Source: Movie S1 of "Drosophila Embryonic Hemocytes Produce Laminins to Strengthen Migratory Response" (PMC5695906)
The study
The authors examine what laminins, proteins of the extracellular matrix, do in the migration of embryonic hemocytes (macrophage-like blood cells), using live imaging, mutants and cell transplantation.

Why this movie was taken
It compares an early phase of hemocyte migration, in the tail and hindgut region, in two genotypes. Dorsal views of live stage 10 embryos. Top panel: control. Bottom panel: LanB1def, homozygous for a deficiency removing LanB1, which encodes the laminin beta subunit shared by both fly laminins. Green: GFP-Moesin, an actin-binding reporter expressed in hemocytes with the srpHemo-Gal4 driver. The grey image is probably transmitted light (not stated). Confocal images every 60 s for 160 min, shown at 15 frames/s; each panel has a clock (h:min:s). The rainbow bar labelled Time is not explained. Scale bars 30 µm. The direction of the embryo axis in the frame is not stated.

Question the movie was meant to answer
Does loss of LanB1 change how hemocytes move in this region, and if so, how?

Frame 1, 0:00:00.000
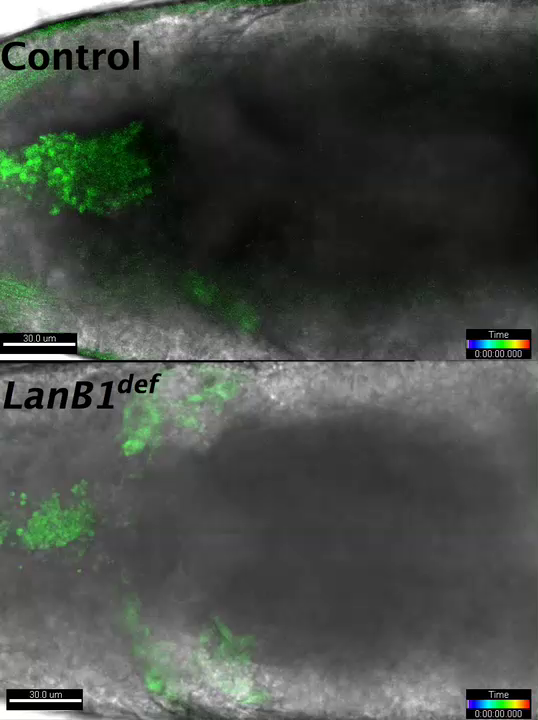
Hemocytes are born in the head mesoderm and spread through the embryo by migration, one route running backward beneath the amnioserosa to the tail (PMC3174947). At stage 10 the germ band is extended, so the tail is folded over the back and its tip lies close to the head, which gives hemocytes a short crossing. Laminins are secreted αβγ trimers that cells can grip through receptors such as integrins. Because both fly laminins share the LanB1 β subunit, its loss should remove functional trimers, apart from any maternal supply. The experiment asks whether hemocytes need that matrix to advance; a deficiency may also remove neighbouring genes.

The control hemocytes have barely entered this region: only one faint, probably deeper flank group is visible, and the large interior holds none. The conspicuous midline mass is made mostly of bodies about 3-4 µm wide, small for hemocytes, so it may be largely yolk granules, whose autofluorescence is known at this stage (PMC5844306), rather than migrating cells. The LanB1 mutant has a similar, smaller midline mass, but its hemocytes already occupy both flanks, and one group has a strand along the rim and a short inward branch. The mutant embryo therefore starts ahead in layout, probably through age, tilt or focal depth, so one frame cannot reveal a migration defect.

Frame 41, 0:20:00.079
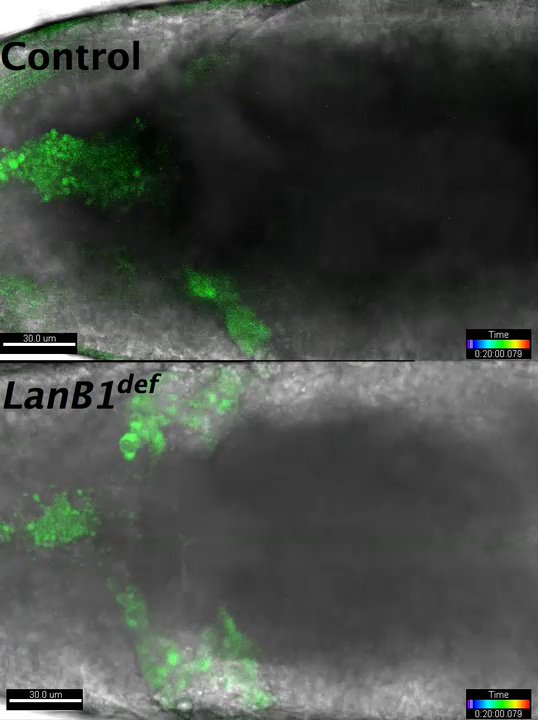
In both genotypes the hemocytes on the flanks are the ones that change during these 20 minutes. The control flank group becomes brighter and lengthens modestly outward, while a faint second group emerges on the opposite flank. These cells are probably moving along or rising into focus. The control therefore also has paired lateral groups, so the earlier contrast in layout was probably partly age or depth.

The midline masses do not advance. The control mass keeps nearly the same front while its label falls by more than a third, and its small bodies only shuffle. Bleaching yolk granules would fade like this, although bodies sinking out of focus could too, so the mass gives no sign of being a front about to move.

LanB1 mutant flank cells become more distinct as bright, rounded bodies, and one has a rim of GFP-Moesin around a dark interior, perhaps a vacuole holding engulfed debris or simply a cell seen in section. The mutant strand along the rim reaches slightly further toward the midline, suggesting that these cells can still move. No laminin-dependent difference is evident yet, and the mutant still occupies more of this region than the control.

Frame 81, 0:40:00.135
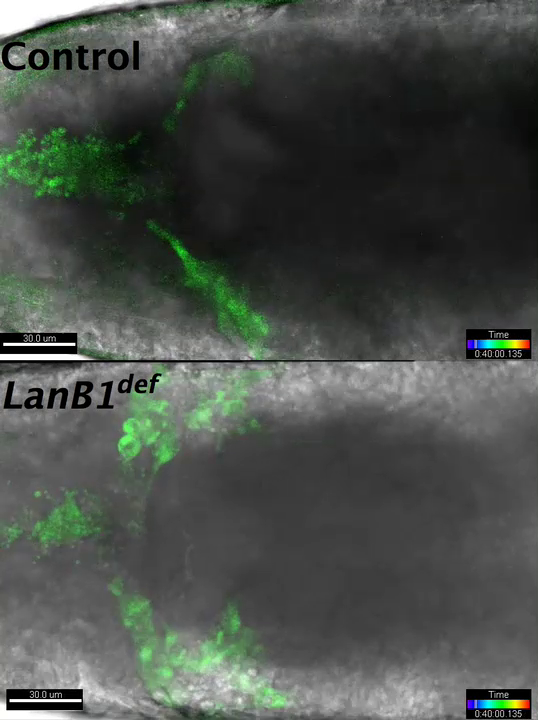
The control hemocytes now begin a directed advance, led by the flanks while the midline mass only fades. From about 26 minutes, one flank group pushes out a thin, GFP-Moesin-rich strand that lengthens steadily toward the midline, its tip gaining roughly 20 µm by 40 minutes (a little over 1 µm/min). The bright spot at its base peaks around 30 minutes, then fades as the strand thickens. This fits cells bunching actin-rich cortex before filing into a narrow path between tissues, although individual cells cannot be counted. The opposite flank follows with a fainter strand, so both sides converge.

LanB1 mutant hemocytes also protrude, from positions already closer to the midline. The rim strand thickens with little gain at its tip, the inward branch deepens by about 6 µm, and large rounded cells on the other flank send a faint, thin thread of 10 µm or more along the rim. Most mutant cell bodies stay where they were, which could mean weaker adhesion. However, these cells had less distance left to cover than the control's, so the two embryos cannot yet be compared step for step.

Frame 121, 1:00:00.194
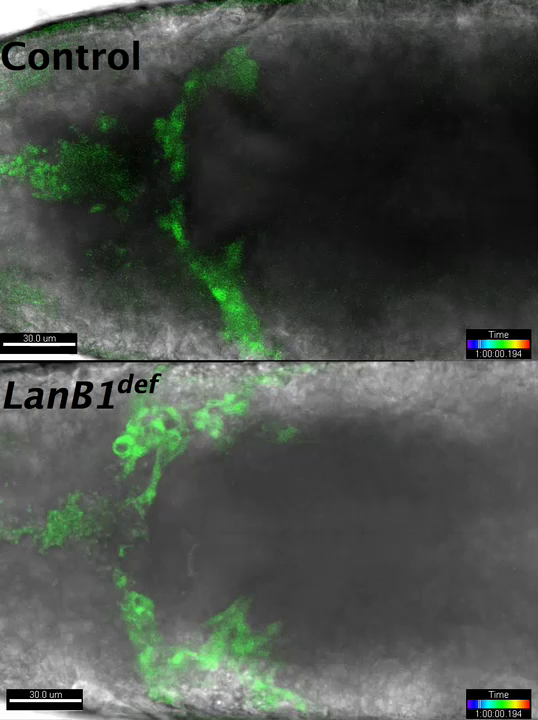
The control hemocytes are closing a bridge across the midline, with the flank that lagged before now doing most of the travelling. Its strand thickens into a knobbly chain by 50 minutes, then sends a thin process toward the opposite strand. It gains about 20 µm over the interval, near 1 µm/min, leaving only a small gap. The leading strand nearly stops advancing and bends to face it. Both follow the rounded edge of the dark interior, so that tissue border is probably the path. Behind, a short branch grows from the flank group into the interior, perhaps opening another route.

LanB1 mutant cells also advance. From about 50 minutes a distinct strand fills the faint extension seen earlier, while only sparse small bodies span the gap to the opposite flank, whose cells also extend spiky protrusions inward. The large vacuolated cell stays put. Losing zygotic LanB1 therefore does not abolish this migration, though the mutant crossing looks thinner and less complete.

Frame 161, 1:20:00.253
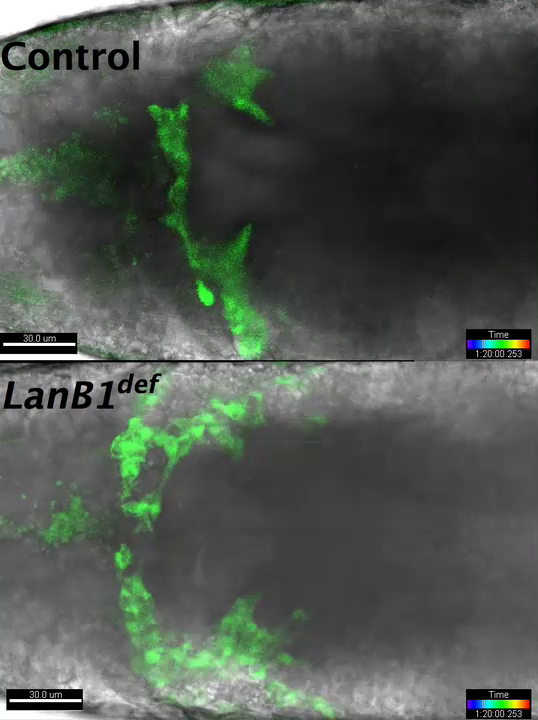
The control hemocytes complete their bridge, then begin turning into the interior. The two strands fuse at the midline by about 1:16, while the neck linking the bridge to one flank thins and breaks around 1:13-1:17. The freed end forks into two lobes, probably exploring for a new hold. That flank group then sends a tapered process roughly 15 µm into the interior by 1:20, mirroring the opposite group's branch, so both flanks may be opening inward routes. Beside the bridge, one compact body becomes intensely GFP-Moesin-positive from about 1:12, perhaps a contracted or dying cell.

LanB1 mutant hemocytes remain active, but rearrange more than they penetrate. One flank's clusters join into a chain, and a second thin process reaches the first strand's tip, enclosing an unlabelled gap. The ring-shaped cell can no longer be distinguished. The strands remain separated by several micrometres, and the interior branch gains only about 2-3 µm. Even so, it lies about 49 µm beyond the mutant bridge, deeper than the control's newer branch at about 39 µm. The mutant thus began ahead and has slowed, which is not what a simple late start would give; weaker traction without laminin is one explanation.

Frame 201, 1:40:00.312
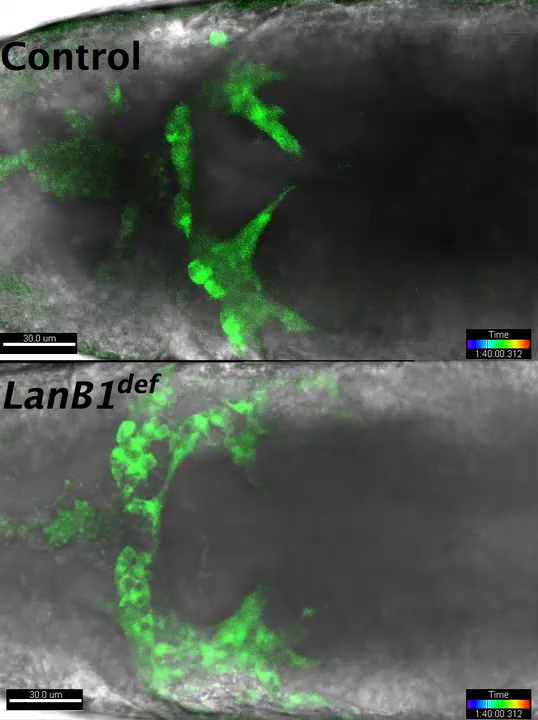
The control hemocytes now commit to the inward route. From about 1:26 both flanks drive GFP-Moesin-rich processes diagonally toward the midline. One gains roughly 24 µm, mostly before 1:36, and the other about 17 µm, near 1 µm/min, leaving the tips about 14 µm apart. The converging tips suggest a shared tissue border, perhaps along the hindgut. The first flank also extends a side branch outward. The earlier bridge loses most of its remaining link by about 1:36, so these cells hold only weak or transient contacts. The bright compact body joins a growing row of bright rounded cells at the bridge's base, making my dying-cell guess less likely.

LanB1 mutant hemocytes nearly close their bridge with a thin process, while the opposite strand fills out with rounded cells with dark interiors. Inward, they add only a faint filament on one flank and about 4 µm on the other. They protrude but scarcely translocate, so the control, which was behind, has almost caught up in depth. This fits poor traction without laminin; slower development remains possible, but the mutant's head start argues against its simply being younger.

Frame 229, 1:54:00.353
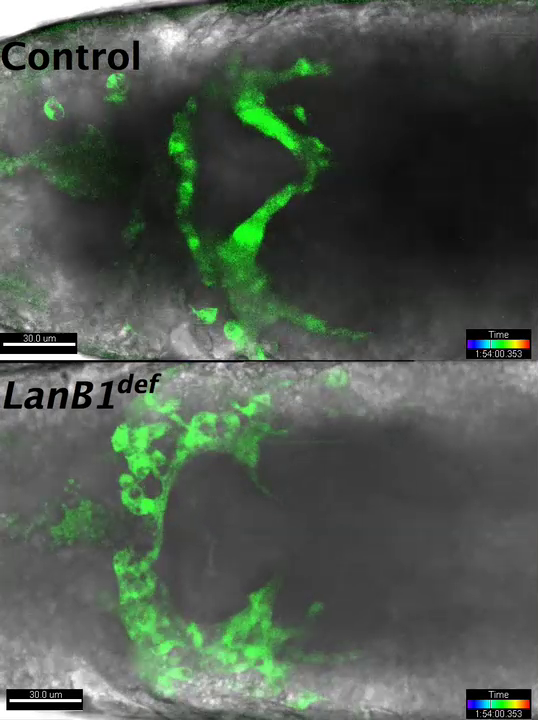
The control hemocytes complete a second link across the midline, deeper in the tail. Both inward strands advance, one by roughly 10 µm and the other slightly less, until their tips meet between about 1:51 and 1:54. GFP-Moesin-rich swellings build up behind both tips, so cell bodies are probably following their leading processes along a shared tissue border, perhaps the hindgut. Both flanks also lengthen outer branches by about 20 µm, opening parallel lateral routes. Cells are leaving the row at the bridge's base: from about 1:49 one separates and shifts between ragged, compact and angular shapes, typical of a motile macrophage. Two isolated cells nearer the midline mass show dark interiors, probably phagocytic vacuoles.

LanB1 mutant hemocytes close their first bridge by about 1:46, half an hour after the control. The link is a thin process that weakens briefly around 1:50 and is continuous again by 1:54. Their inward filament hardly gains, while the opposite strand thickens and creeps a few micrometres, so the control front has now passed it. Clustered, rounded cells accumulate behind the mutant fronts, which supports impaired advance rather than a shortage of hemocytes.

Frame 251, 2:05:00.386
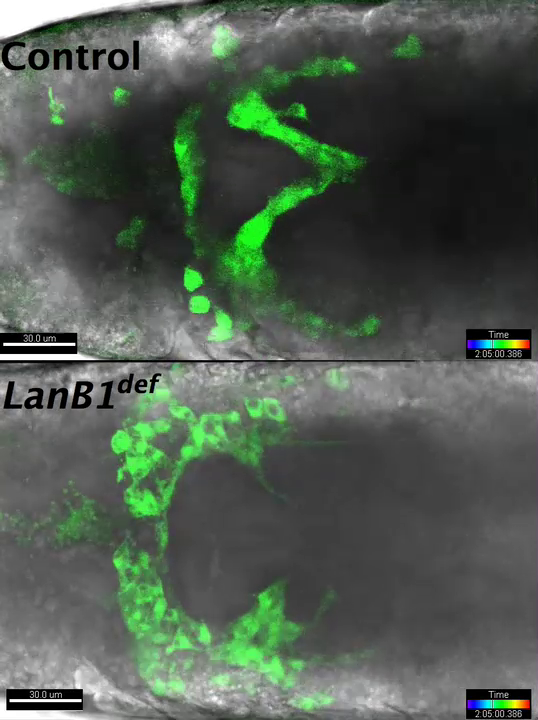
The control hemocytes now turn their meeting point into a shared front that advances along the midline. After contact the joined tip sharpens and moves about 14 µm deeper into the tail, near 1.3 µm/min, while both arms stay attached and the first thickens along its length. Cells are probably still feeding in behind the leaders along a common tissue border. One outer branch gains about 10 µm, and an isolated cell appears ahead of it from about 2:01. Near the bridge's base, two bright cells touch around 2:01 and separate by 2:05, the leader moving on toward the bridge. This resembles the contact repulsion described in other hemocytes.

LanB1 mutant hemocytes gain only a few micrometres with their main fronts, though thin processes still extend, one by roughly 7 µm. Rounded cells remain crowded behind, so protrusion without translocation persists. Their dark interiors may simply reflect cortical labelling rather than the vacuoles I suggested.

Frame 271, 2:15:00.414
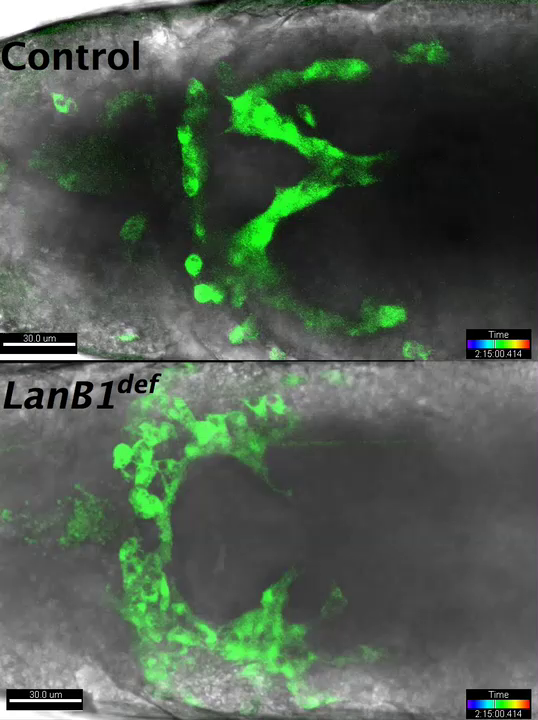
The control hemocytes are opening up their shared midline front while still moving deeper. From about 2:08 the joined tip splits into two GFP-Moesin-rich prongs. The longer one gains roughly 10 µm, slightly slower than before, probably because leading cells are probing separate paths. The arms stay attached and the first thickens, consistent with continued feeding from behind. The outer branches advance too: one gains about 10 µm behind a brightening swelling, the other about 5 µm, with the isolated cell ahead of it also moving about 10 µm. In the first bridge, separate rounded bodies become easier to distinguish.

The two bright cells near its base touch again by 2:06, stay pressed together around 2:10, then part by 2:15, so my contact-repulsion reading was too simple.

LanB1 mutant hemocytes thicken their bridge, so some material still moves in. Inward, one strand extends a narrow process about 7 µm, while the opposite filament barely gains and the cells behind stay crowded. This still fits weak traction, though delay is not excluded.

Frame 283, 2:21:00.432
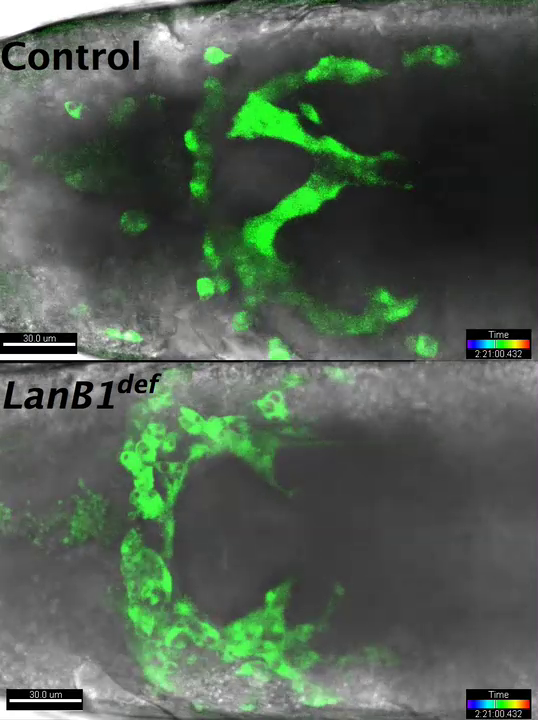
The control hemocytes keep pushing deeper, and the lead at the shared midline front changes. The longer prong gains little, while the other sends out a thin GFP-Moesin process about 15 µm long that becomes the front by 2:21. Leadership seems to depend on which cell's protrusion finds a path, though cell bodies have not yet followed. At the rear, the first arm loses its fine trailing spikes and gathers into a dense wedge with one pointed corner, perhaps as most rear adhesions release. Both outer branches gain about 5 µm, one splitting into two lobes, though slight tissue drift may contribute. Of the two bright cells, one puts out a fine thread toward the other at 2:16, and the former leader moves back about 10 µm to its partner, so contact does not simply drive them apart.

LanB1 mutant hemocytes reshape without advancing. The inward filament is static, the opposite tip withdraws about 3 µm, and a neighbouring process becomes thin and continuous. The bridge keeps the width it reached earlier, about 5 µm, so cells are holding there rather than moving on. Protrusions that fail to hold at the inward fronts fit weak traction on laminin-poor tissue.

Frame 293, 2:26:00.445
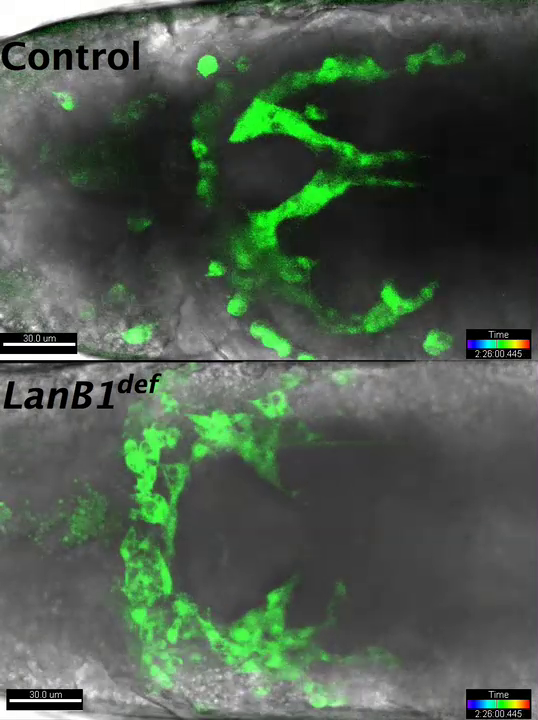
The control hemocytes draw their two prongs apart into parallel leading processes and start bringing bulk forward behind them. The shorter prong regains about 8 µm, roughly level with the other, which adds about 4 µm. The hazy GFP-Moesin web between them clears from about 2:24. One arm narrows along its shaft while a bright swelling reaches the fork, so cell bodies are probably now following, as they had not at 2:21. Both prongs likely track opposite edges of the same tissue.

One outer branch gains about 9 µm as its stalk thins behind a bright swelling, which looks like translocation rather than stretching alone. Several compact cells near the bridge's base shift outward together, perhaps carried partly by moving tissue, which makes it harder to read their encounters as responses to contact.

LanB1 mutant hemocytes change shape within the crowded rim, some becoming more angular, while their inward tips gain only a few micrometres. Their cortical actin remains dynamic, so the deficit still looks like poor conversion of protrusion into travel.

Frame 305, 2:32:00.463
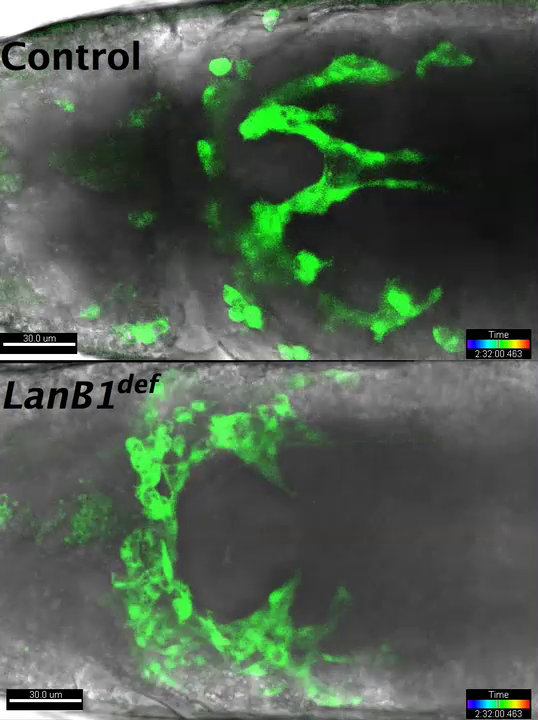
The control hemocytes now consolidate more than they advance. The shared front gains only about 3 µm on one prong and 6 µm on the other, and cells at the rear shift forward by several micrometres too, so part of this could be tissue movement. The arms stay tied at the fork: from about 2:28 a fine GFP-Moesin band with a smooth, concave rear edge spans them, suggesting a contact under tension, so my idea of the prongs drawing apart was overstated. The first arm's pointed rear rounds up, consistent with retraction behind the leaders.

Behind them, one flank cell condenses and separates from the hazy group, while the nearby outer branch loses most of its faint trailing link. An elongated body near the bridge's base rounds up, then joins two compact cells by 2:31, so contact here need not disperse hemocytes. The first bridge fades to sparse remnants.

LanB1 mutant hemocytes rearrange within their crowded rim and bridge, but their inward tips scarcely move. The control's slowdown makes this brief comparison less telling than the earlier ones.

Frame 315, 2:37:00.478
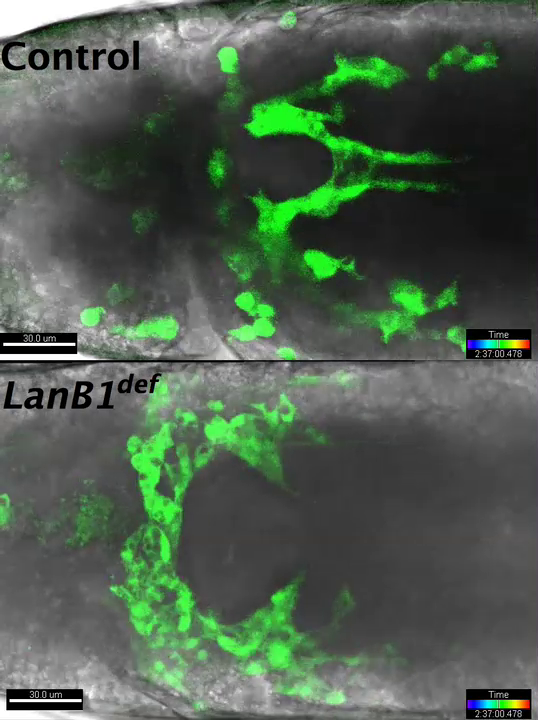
The control hemocytes resume their advance after the brief consolidation, mainly by extending processes rather than moving bulk. One midline prong lengthens by about 16 µm into a thin, actin-rich process, while its partner gains about 6 µm. Rear cells also shift 3-5 µm, so some of this is probably tissue drift. At the fork, a second GFP-Moesin band forms ahead of the concave rear one, leaving a weaker area between them; the arms are probably joined by a spread contact rather than a single tether. The first arm thickens behind a narrower neck, suggesting bodies bunching before they follow.

The condensed flank cell now polarises: from about 2:34 it sends a process toward the deeper tail, which branches by 2:37. Three compact cells resolve into four; one stands apart by 2:33, then rejoins by 2:36.

LanB1 mutant hemocytes change shape and packing, but their inward tips stay almost fixed and one outer process shortens. With the control advancing again, the contrast again favours impaired translocation, though not its cause.

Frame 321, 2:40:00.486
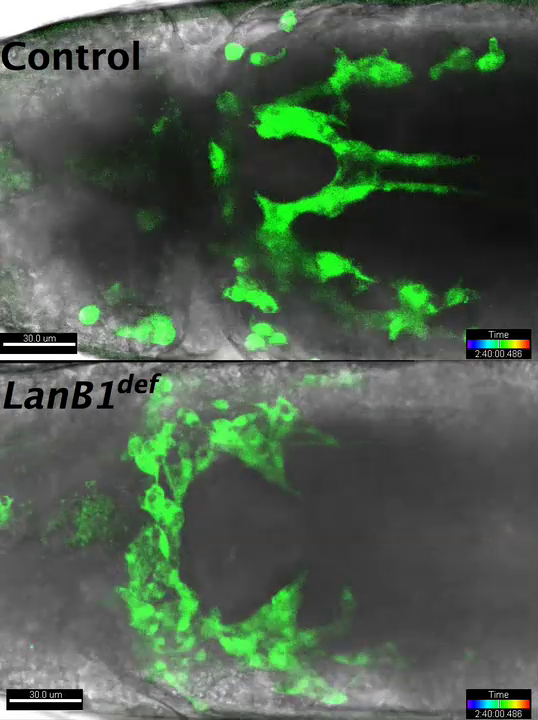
The control hemocytes end the movie still advancing along the midline and both flanks. The leading prong gains about 8 µm and its partner about 4 µm, but the arms' rear shifts about 3 µm too, so part is probably tissue drift. The two fork bands persist, holding the arms together. The polarised flank cell moves its body about 5 µm and reduces its branched process to one taper, as if settling on a direction. Near the bridge's base, the compact cells regroup: two join a hazier neighbour in a chain while the others move apart. On the opposite flank, one bright body resolves into two by 2:40, through either division or separation of overlapping cells.

LanB1 mutant hemocytes loosen parts of their crowded rim, leaving thin links between rounded cells, while their main inward tips barely move.

Overall, the leading control front ends about 100 µm beyond the first bridge and the main mutant front about 58 µm. Since 1:20 the control front has gained roughly 65 µm relative to its bridge, the mutant only about 9 µm, although the mutant was deeper at 1:20. Losing LanB1 apparently spares protrusion but impairs advance. One embryo per genotype cannot exclude slower development or neighbouring-gene effects, but a simple late start is unlikely.

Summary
Hemocytes migrate by pushing out actin-rich processes, gripping their surroundings and bringing cell bodies forward; laminins may supply part of that grip. In the control, flank groups sent GFP-Moesin-rich strands toward the midline from about 0:26, at roughly 1 µm/min, and bridged it by 1:16. This bridge later broke into remnants. From 1:26 both flanks drove strands deeper, and their tips met between 1:51 and 1:54. The joined front advanced, split into two prongs from 2:08 and was still extending at 2:40, with outer branches running parallel along both flanks. Swellings moving up behind the tips suggest that bodies followed. The control bridge itself shifted about 13 µm in the same direction after 2:00, so moving tissue carried part of the late advance.

The LanB1 mutant hemocytes started ahead, with both flanks occupied and an inward branch at 0:00. They also extended strands, but closed only a thin bridge by about 1:46. Rounded cells then crowded along it and on both flanks. They kept changing shape and protruding, while the main inward fronts gained little.

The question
In these two embryos, yes: without LanB1, hemocytes still enter the region, protrude and rearrange, but advance much less and remain crowded behind their fronts. At 1:20 the mutant's inward front is still the deeper, about 49 µm beyond its bridge against 39 µm. By 2:40 the control front is about 100 µm beyond its bridge and the main mutant front about 58 µm. Measured from the bridge, which removes most drift, the control gained roughly 65 µm in that time and the mutant about 9 µm.

The movie therefore answers whether movement changes clearly for this pair, but how only partly. Weak traction fits, but so do a blocked path, altered tissue shape or slower development; a simple late start does not, since the mutant began ahead. One embryo per genotype, neighbouring deleted genes and missing depth information limit the conclusion.

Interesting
Control strands from opposite flanks meet, stay linked by GFP-Moesin bands and exchange the lead (2:05-2:40). Hemocytes may cooperate through contacts, or simply share a tissue border. The linkage looks convincing, its mechanical role uncertain; cutting one arm with a laser and measuring recoil and front speed would test it.

Mutant hemocytes accumulate along the bridge, which widens late, while control cells there become sparse (2:05-2:40). Laminin may help cells leave one another or their starting tissue, as well as advance. The crowding is clear, its cause is not; single-cell tracking, proliferation markers and LanB1 rescue would help, as would placing wild-type hemocytes in mutant hosts.

The midline mass fades about tenfold in the control but only about twofold in the mutant, without ever advancing (0:00-2:40). Its bodies, about 3-4 µm wide in the control, are small for hemocytes, so they may be autofluorescent yolk granules, which are known at this stage (PMC5844306). I am unsure, since cells sinking out of focus would also fade; imaging an embryo without GFP, or adding a second hemocyte marker, would settle it.

